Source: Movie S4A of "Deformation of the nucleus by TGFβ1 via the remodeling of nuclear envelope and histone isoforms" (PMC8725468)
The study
The authors treat cultured human Huh7 hepatocellular carcinoma cells with the cytokine TGFβ1 and examine the cell nucleus: its shape, the proteins of the nuclear envelope and lamina, and the histones in the chromatin. They use fixed-cell staining, live imaging and depletion of individual proteins.

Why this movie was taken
It is part of the live imaging of the two lamin types in TGFβ1-treated cells. The cells express YFP-lamin B1 (green, B-type lamin) and mCherry-lamin A (red, A-type lamin). The related figure also lists CFP-H2B (chromatin, cyan); according to the captions that channel is shown in the companion Movie S4B, not here. Single panel, live confocal imaging; the related figure's images are sums of z-stacks. Recording began after 24 h of TGFβ1. The printed clock counts from the first frame, not from TGFβ1 addition, and runs from 0 to 7 h 30 min over 46 frames, so about 10 min apart. Scale bar 15 µm. There is no untreated cell for comparison in this file.

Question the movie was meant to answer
Where are lamin A and lamin B1 in the nucleus of a TGFβ1-treated cell, and how does each behave over time?

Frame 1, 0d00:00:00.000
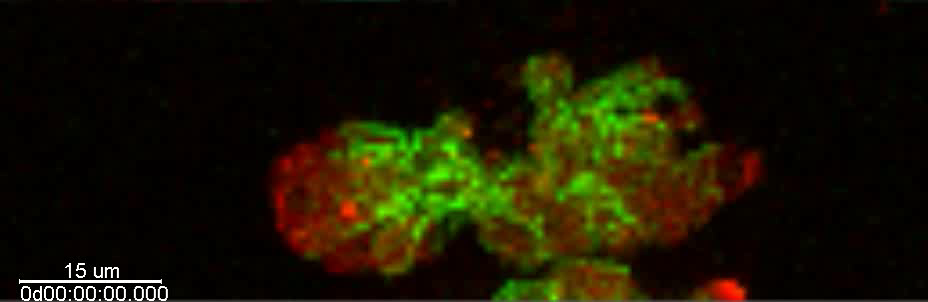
The nuclear lamina is a meshwork of intermediate filaments under the inner nuclear membrane that supports the nucleus and anchors chromatin. From other work, lamin B1 stays farnesylated and membrane-bound, whereas mature lamin A loses that lipid anchor, contributes much of the nucleus's stiffness, and also has a mobile nucleoplasmic pool. The two form separate but interwoven networks. The movie asks how each is arranged, and whether that arrangement holds, in a Huh7 cell already exposed to TGFβ1 for 24 h.

At the start the lamina is already severely misshapen and unevenly composed. Instead of a smooth oval, it forms two lobed masses joined by a narrower waist, with small buds, spanning roughly 50 µm; this could be one deeply lobed nucleus or two touching nuclei. A dark gap separates it from a neighbouring nucleus, cut off by the field edge, whose nearest lobe carries an intense mCherry-lamin A plaque. YFP-lamin B1 is gathered into strands and patches, densest around the waist and the adjoining lobes. Lamin A is spread more evenly and extends beyond lamin B1, dominating the rounded lobe at one end and the opposite tip, which bears a lamin A cap. In other cells lamin B1 is diluted where the envelope curves sharply, and such sites tend to rupture (PMC8928808), so weakened lamina is plausible here. Folds can also brighten a summed projection, and without an untreated cell, neither TGFβ1 nor tagged-lamin expression can be singled out as the cause.

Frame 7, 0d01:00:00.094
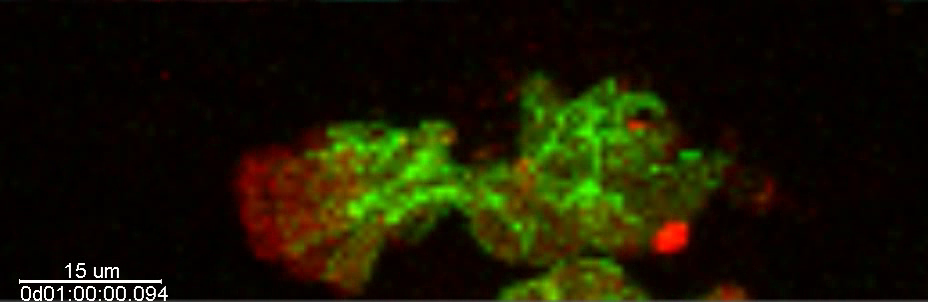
The nuclear envelope is being actively remodelled in interphase, and its two ends behave differently. The lamin A-rich end lobe pushes outward by about 6 µm over the first 40 min, away from the waist, then becomes blunter; a bud on its flank lengthens. Meanwhile the lamin B1 strands near the waist shift from a tangled patch to bundles running along the long axis, as expected if cytoskeletal forces are stretching that region, although folding could look similar.

The opposite end changes abruptly. Its tip cap disperses by 0:30. Between 40 and 50 min its rounded lobe loses about half its diffuse mCherry-lamin A while keeping YFP-lamin B1, a compact, intense lamin A body appears at its margin and persists, and the tip bud fades to fragments. The upper lobes of the same mass also dim by about a third by 1:10, whereas the mass beyond the waist does not, and a faint lamin A haze rises just outside. A weakly supported site has probably ruptured: elsewhere, mobile A-type lamins, but not farnesylated lamin B1, are recruited to ruptures (PMC8909658). This movie has no leakage reporter, but in a sister recording of another TGFβ1-treated cell, GFP-NLS floods the cytoplasm as a similar lamin A body forms.

The plaque on the neighbouring nucleus disperses by 0:40, although that lobe is only partly in view.

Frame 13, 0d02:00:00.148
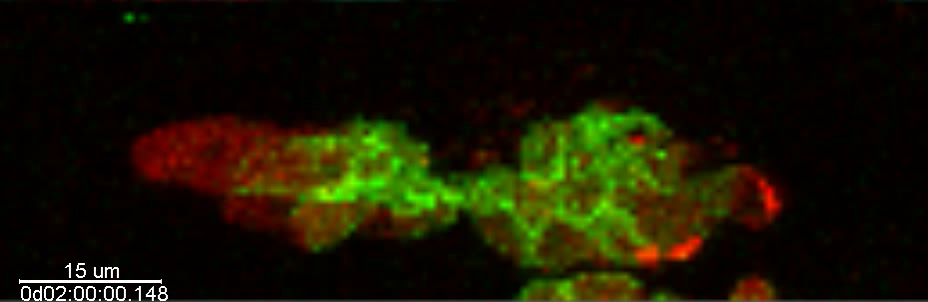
The lamin A-rich end of the nucleus is driven out into a long protrusion that lamin B1 barely enters. A small tip extends and retracts before 1:30; then the lobe narrows and advances about 14 µm in 20 min, before shortening and widening by 2:00. This reversibility suggests fluctuating cytoskeletal pushing or pulling on a deformable lamina, with existing lamin A redistributing rather than new lamina being synthesised. The lamin B1 strands stay near the waist, which tightens into a lamin B1-rich bridge by about 1:30, consistent with a less mobile, membrane-anchored network, though stretching could also thin it.

At the other end, the emptied lobe refills: its diffuse mCherry-lamin A climbs steadily from 1:10 and reaches roughly four-fifths of its earlier brightness by 1:40, as expected if the envelope reseals and lamin A is re-imported. The compact lamin A body persists meanwhile. A second focus appears beside it at 1:30, matches it by 1:40, and both flatten into a marginal band by 2:00, which favours envelope-associated lamin A over a detached fragment. The tip bud swells again under a brightening lamin A cap, possibly local reinforcement or repair, though a fold viewed edge-on could contribute.

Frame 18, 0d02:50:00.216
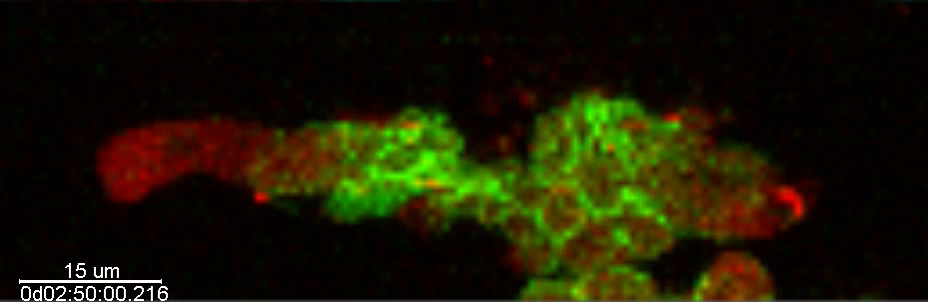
A second lobe now goes through the same change as the first. Between 2:10 and 2:20 the small flank lobe beside the lamin A-rich end loses most of its diffuse mCherry-lamin A. It keeps its YFP-lamin B1, with a compact lamin A focus at its edge. In the companion recording of this same cell, H2B still fills the lobe and brightens, so it has not simply been squeezed empty. The recurrence strengthens the case for local envelope rupture: mobile lamin A would escape or redistribute while chromatin and farnesylated lamin B1 stay, and the focus could mark the damaged site, although no reporter shows the leak itself.

At the opposite end, the marginal lamin A band largely disperses by 2:20 beside the already refilled end lobe, which later broadens, while the tip cap persists. That is the order expected of repair: diffuse lamin A returns first and the accumulation then dissolves. The lamin A-rich protrusion first retracts about 7 µm, then pinches at 2:40 and extends into a curved arm by 2:50. Lamin B1 again barely enters, so this region probably remains especially deformable.

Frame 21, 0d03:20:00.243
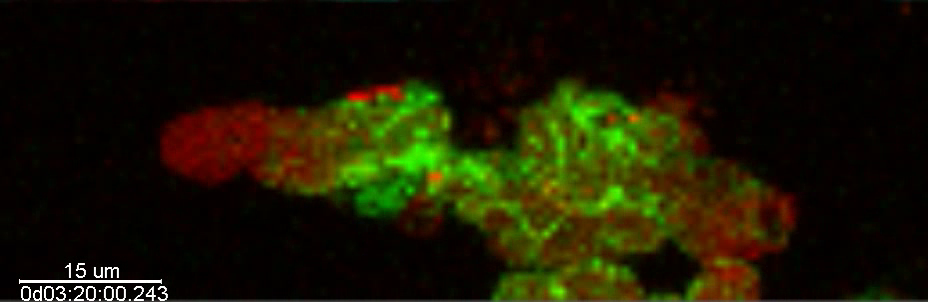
The nucleus pulls its lamin A-rich protrusion back in while the lamina builds and disperses local lamin A accumulations. The curved arm retracts about 6–7 µm, mostly in the first 10 min, bends briefly at 3:10, then rounds into a bulb with a sharp neck. YFP-lamin B1 still stops near that neck, so repeated deformation has not mixed the two networks there.

On the lobe next to the waist, a faint mCherry-lamin A rim becomes an intense plaque about 6 µm long between 3:10 and 3:20. That speed favours recruitment of existing lamin A, perhaps to a damaged or strained envelope; unlike the earlier foci, no lobe visibly empties beforehand, and a fold turning edge-on could look similar.

The flank lobe's lamin B1 sheet has not regained lamin A an hour after losing it, although its edge focus fades by 3:20. The opposite tip's cap also weakens into a dull ring, so such accumulations are transient, whether or not they reflect repair.

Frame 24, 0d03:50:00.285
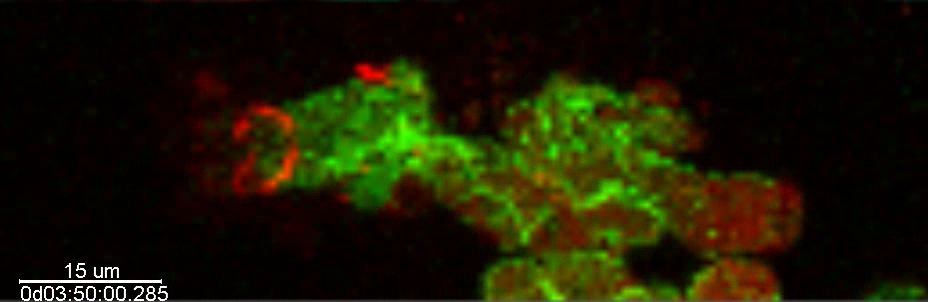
The nucleus probably ruptures at its lamin A-rich end. The bulb broadens and its neck opens by 3:30, then a small bud and a bulge appear on its flanks at 3:40. Between 3:40 and 3:50 the bulb loses nearly all its diffuse mCherry-lamin A, and a broken lamin A ring appears at its former base. A faint lamin A haze, absent 10 min earlier, surrounds this half of the nucleus, and a bud remnant lies beyond. The bulb itself need not have collapsed: in the companion recording of the same cell, H2B extends several micrometres past the ring. Escape of mobile lamin A into the cytoplasm, with recruitment to a torn or strained envelope around retained chromatin, therefore fits better than squeezing alone, though no NLS reporter is present.

The adjoining lobe also drops to about 40% of its earlier diffuse lamin A while its YFP-lamin B1 network stays, so the two probably shared nucleoplasm. Lamin A beyond the waist is retained, implying restricted exchange there or two separate nuclei.

The lateral plaque shortens to about 4 µm but persists at least 30 min, so not every accumulation disperses quickly. At the opposite end, the tip ring gives way to a blunt lobe filled with diffuse lamin A.

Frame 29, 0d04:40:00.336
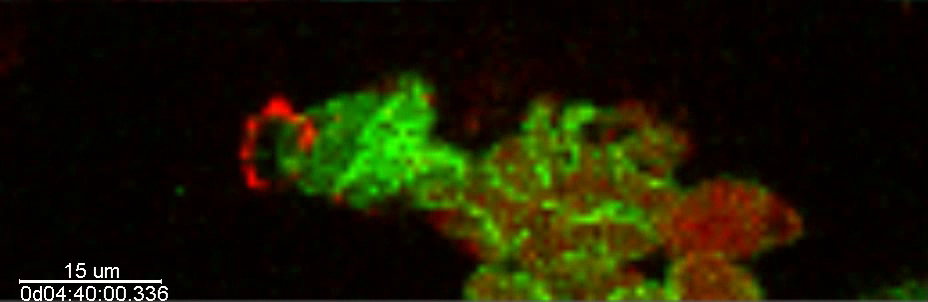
The ruptured-looking end now carries a lamin A-lined shell rather than a filled lobe. At 4:00 a sharp outer mCherry-lamin A edge joins the broken basal ring. Together they frame a compartment about 9 µm long, almost free of diffuse lamin A and poor in YFP-lamin B1. It is not empty: in the companion recording of the same cell, H2B fills it. Lamin A has therefore probably been recruited to damaged or exposed surfaces around herniated chromatin, though edge-on folds could contribute. The haze thins beside the shell while rising faintly around the mass beyond the waist, as if escaped lamin A spreads through a cytoplasm that both halves share.

From 4:20 the outer edge draws back, shortening the shell to 7–8 µm. The adjoining lobe, down to about a fifth of its earlier diffuse lamin A, has regained none after 50 min, so any resealing has not restored it, while lamin B1 thickens into bundles toward the waist, perhaps as the lobe contracts or folds. The lateral plaque largely disperses by 4:10, so it too was transient.

Beyond the waist, diffuse lamin A is kept; the opposite lobe even brightens and forms a lamin A-rimmed tip bud, supporting separate behaviour of the two ends.

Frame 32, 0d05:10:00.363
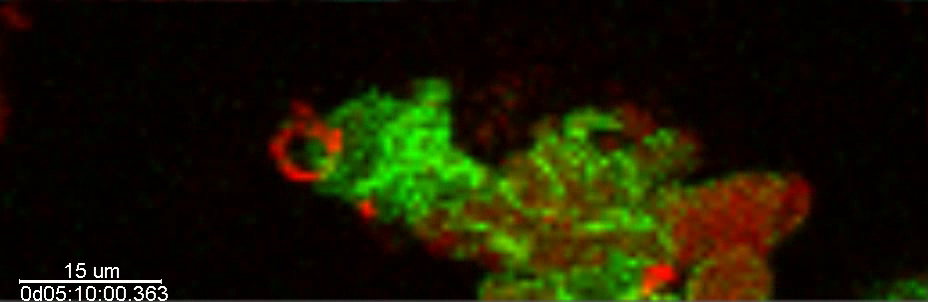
The neighbouring nucleus now probably ruptures too. Between 5:00 and 5:10 its middle lobe, across a dark gap from the lobed mass, loses diffuse mCherry-lamin A, keeps its YFP-lamin B1, and gains an intense lamin A plaque roughly 4 µm long at its margin. The plaque forms where a small lamin A-rich, lamin B1-poor bud had stood since about 4:40, so the bud was probably the weak site. The pairing of loss and focus matches the earlier flank-lobe event, so the behaviour is not peculiar to one nucleus. Its lobe beneath the end lobe stays filled, suggesting restricted exchange inside this nucleus, although the field edge cuts it off and there is no leakage reporter.

The lamin A-lined shell on the main nucleus contracts from about 9 to 7.5 µm in its longer dimension, and its broken outline becomes a nearly continuous ring. Existing lamin A is probably being compacted as the membrane shrinks; resealing is possible, but neither the shell nor the adjoining lobe refills, 80 min after the loss. A small lamin A focus also strengthens on that lobe's flank by 5:00 and persists, perhaps marking another strained site.

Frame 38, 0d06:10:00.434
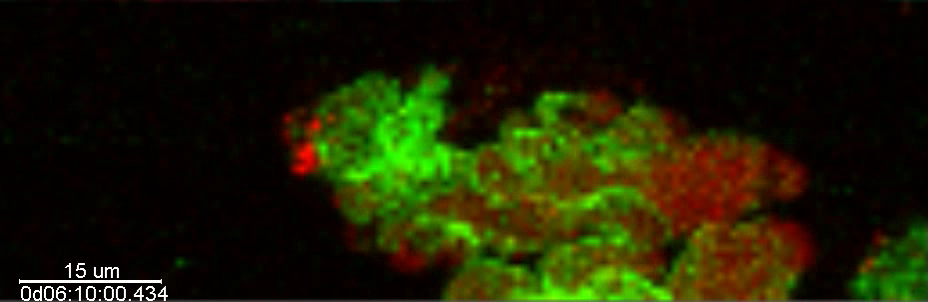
Lobes that lost lamin A now recover it, consistent with envelope repair as at the end lobe earlier. In the neighbouring nucleus's middle lobe, the intense mCherry-lamin A plaque holds until 5:30, shrinks at 5:40 and is gone by 6:00, while diffuse lamin A returns among the YFP-lamin B1 strands, reaching its former brightness by about 5:50. Resealing followed by nuclear re-import would explain this pairing, though the lobe also shifts further into view and there is no leakage reporter.

On the main nucleus, the small flank focus disappears by 5:40, and diffuse lamin A only begins to return to the adjoining lobe at about 6:10, more than two hours after its loss. The chromatin-containing shell instead crumples: its ring closes by about 5:40 and condenses into a few lamin A foci, probably as surplus membrane and lamina are compacted.

Remodelling continues elsewhere. By 6:10 another lobe of the neighbouring nucleus, the one beneath the end lobe that stayed filled, gains a lamin A-rich, lamin B1-poor bulge, probably a new weak site. A third nucleus entering at the field edge is rich in lamin B1 with lamin A mainly in rim foci, as if it too had lost its diffuse pool.

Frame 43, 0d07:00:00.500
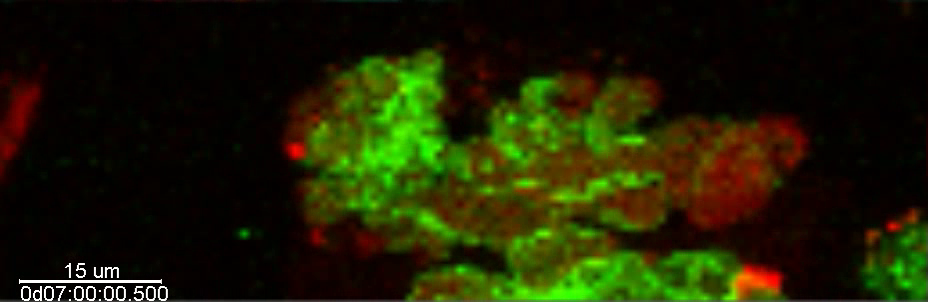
The weak bulge on the neighbouring nucleus probably ruptures, completing a bulge-then-loss sequence. Its lamin A-rich, lamin B1-poor bulge grows against the main nucleus's end lobe by 6:20, and mCherry-lamin A gathers along its base at 6:30. By 6:40 this lobe has lost much of its diffuse lamin A but keeps its YFP-lamin B1, while an intense plaque forms at the base and then compacts through 7:00. A lamin A haze rises around this nucleus over the same 20 min, as expected for escape into cytoplasm; it does not spread around the upper, far side of the main nucleus, so the two probably lie in different cells. This is not the middle lobe that emptied at 5:10; that one stays refilled, so the nucleus fails at one site after another. The lobe also shifts toward the field edge, and leakage has no dedicated reporter.

The end lobe's tip bud changes differently: it hollows at 6:20–6:30 under a bright lamin A cap, which fades as the bud refills by 6:50, perhaps a small breach that reseals quickly.

At the opposite end, the shell's lamin A foci merge into one compact focus, and the adjoining lobe continues regaining diffuse lamin A, reaching about two-thirds of its level before the loss and supporting slow recovery.

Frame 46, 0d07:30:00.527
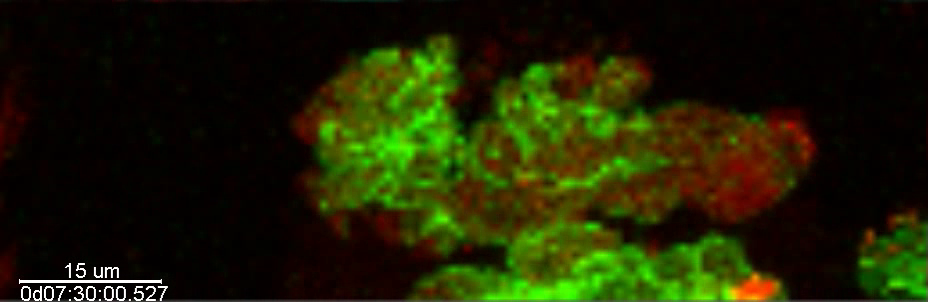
The nuclei end the recording still cycling between local lamin A accumulation and dispersal. The focus left by the crumpled shell weakens at 7:10 and 7:20 and is gone by 7:30, while faint mCherry-lamin A persists along that margin. The adjoining lobe holds diffuse lamin A at about two-thirds of its brightness before the loss. The focus was therefore probably a reversible assembly, resorbed as the envelope recovered, rather than a permanent aggregate, although it could have moved out of view.

At the opposite end, the tip bud hollows again at 7:10, gains a sharp lamin A band at 7:20, and partly refills as the band weakens by 7:30. This repeated cycle suggests a persistently weak site that breaches and reseals, though folding could contribute. The neighbouring end lobe stays filled.

In the neighbouring nucleus, the plaque persists about 50 min after its lobe emptied, with little diffuse lamin A regained and haze still outside, so repair appears incomplete. YFP-lamin B1 strands rearrange but remain concentrated in the same lobes. Overall, lamin A redistributes readily here while lamin B1 stays envelope-bound; TGFβ1's role cannot be judged without an untreated cell.

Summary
The nuclear lamina combines farnesylated, membrane-bound lamin B1 with lamin A, part of which is mobile in the nucleoplasm. In this severely lobed nucleus, or pair of touching nuclei, lamin B1 forms strands densest near the waist, while lamin A also fills lamin B1-poor lobes. From about 1:30 to 3:20 one such lobe was repeatedly driven out and pulled back, probably by cytoskeletal forces acting on a weak lamina.

Lobes lost diffuse lamin A within a frame or two while keeping lamin B1, and gained intense lamin A foci, rings or plaques: near 0:50, 2:20 and 3:50 in the main nucleus, and 5:10 and 6:40 in two different lobes of a neighbouring nucleus. Lamin A haze rose outside at 0:50, 3:50 and 6:40. Envelope rupture with lamin A escape and recruitment is the likeliest explanation. This movie has no dedicated leakage reporter, but GFP-NLS escapes in a sister recording as such a body forms, and the companion chromatin channel shows H2B retained in the emptied lobes. Recovery varied. The 0:50 lobe largely refilled by 1:40 and the 5:10 lobe by 5:50; the lobe adjoining the 3:50 rupture waited over two hours and reached about two-thirds, while the lamin A shell beside it shrank to a focus that was gone by 7:30.

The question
The movie partly answers it. Lamin B1 occupies strands and sheets concentrated around the waist and neighbouring lobes; lamin A is more diffuse, reaches lamin B1-poor tips and protrusions, and intermittently concentrates at margins (0:00, 2:50). Lamin B1 strands rearrange but stay with their lobes, whereas lamin A leaves, accumulates and disperses within tens of minutes (3:50, 6:10, 7:30). Projection cannot separate rim from interior reliably, because folds brighten both signals. In sister recordings with only tagged H2B, untreated nuclei are mostly smooth ovals and some TGFβ1-treated nuclei become lobed, so lobing does not require tagged lamins. Without an untreated lamin-tagged cell, the lamin behaviour itself cannot be attributed to TGFβ1.

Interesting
Lamin A loss is repeatedly paired with a local plaque, sometimes followed by refilling. I am confident of the pairing and fairly confident of rupture and repair; elsewhere mobile A-type lamins are recruited to ruptures through BAF, whereas farnesylated lamin B1 is not (PMC8909658). Test it with an NLS reporter and cGAS in lamin-tagged cells, with and without BAF depletion, and compare untreated cells.

Lamin B1-poor regions appear before emptying: the long arm at 2:50 precedes the 3:50 loss, a small bud from 4:40 precedes 5:10, and a bulge at 6:10 precedes 6:40. Local lamin B1 shortage may set the weak sites, with moderate confidence from three cases; in other cells, lamin B1 dilution at high curvature favours rupture (PMC8928808). Map lamin B1 intensity against rupture site across many nuclei, then restore lamin B1 or disrupt actomyosin or LINC coupling.

Neighbouring lobes lose or keep lamin A independently, even within the neighbouring nucleus, so narrow necks or chromatin may restrict exchange. The lobed nucleus in the GFP-NLS recording instead loses the reporter from all its lobes together, so my confidence is low, and the two masses may be separate nuclei. Haze from the 3:50 event reaches both, which hints at one shared cytoplasm. Resolve connections with full z-stacks or electron microscopy, and photoactivate a nucleoplasmic protein in one lobe to see whether it spreads.

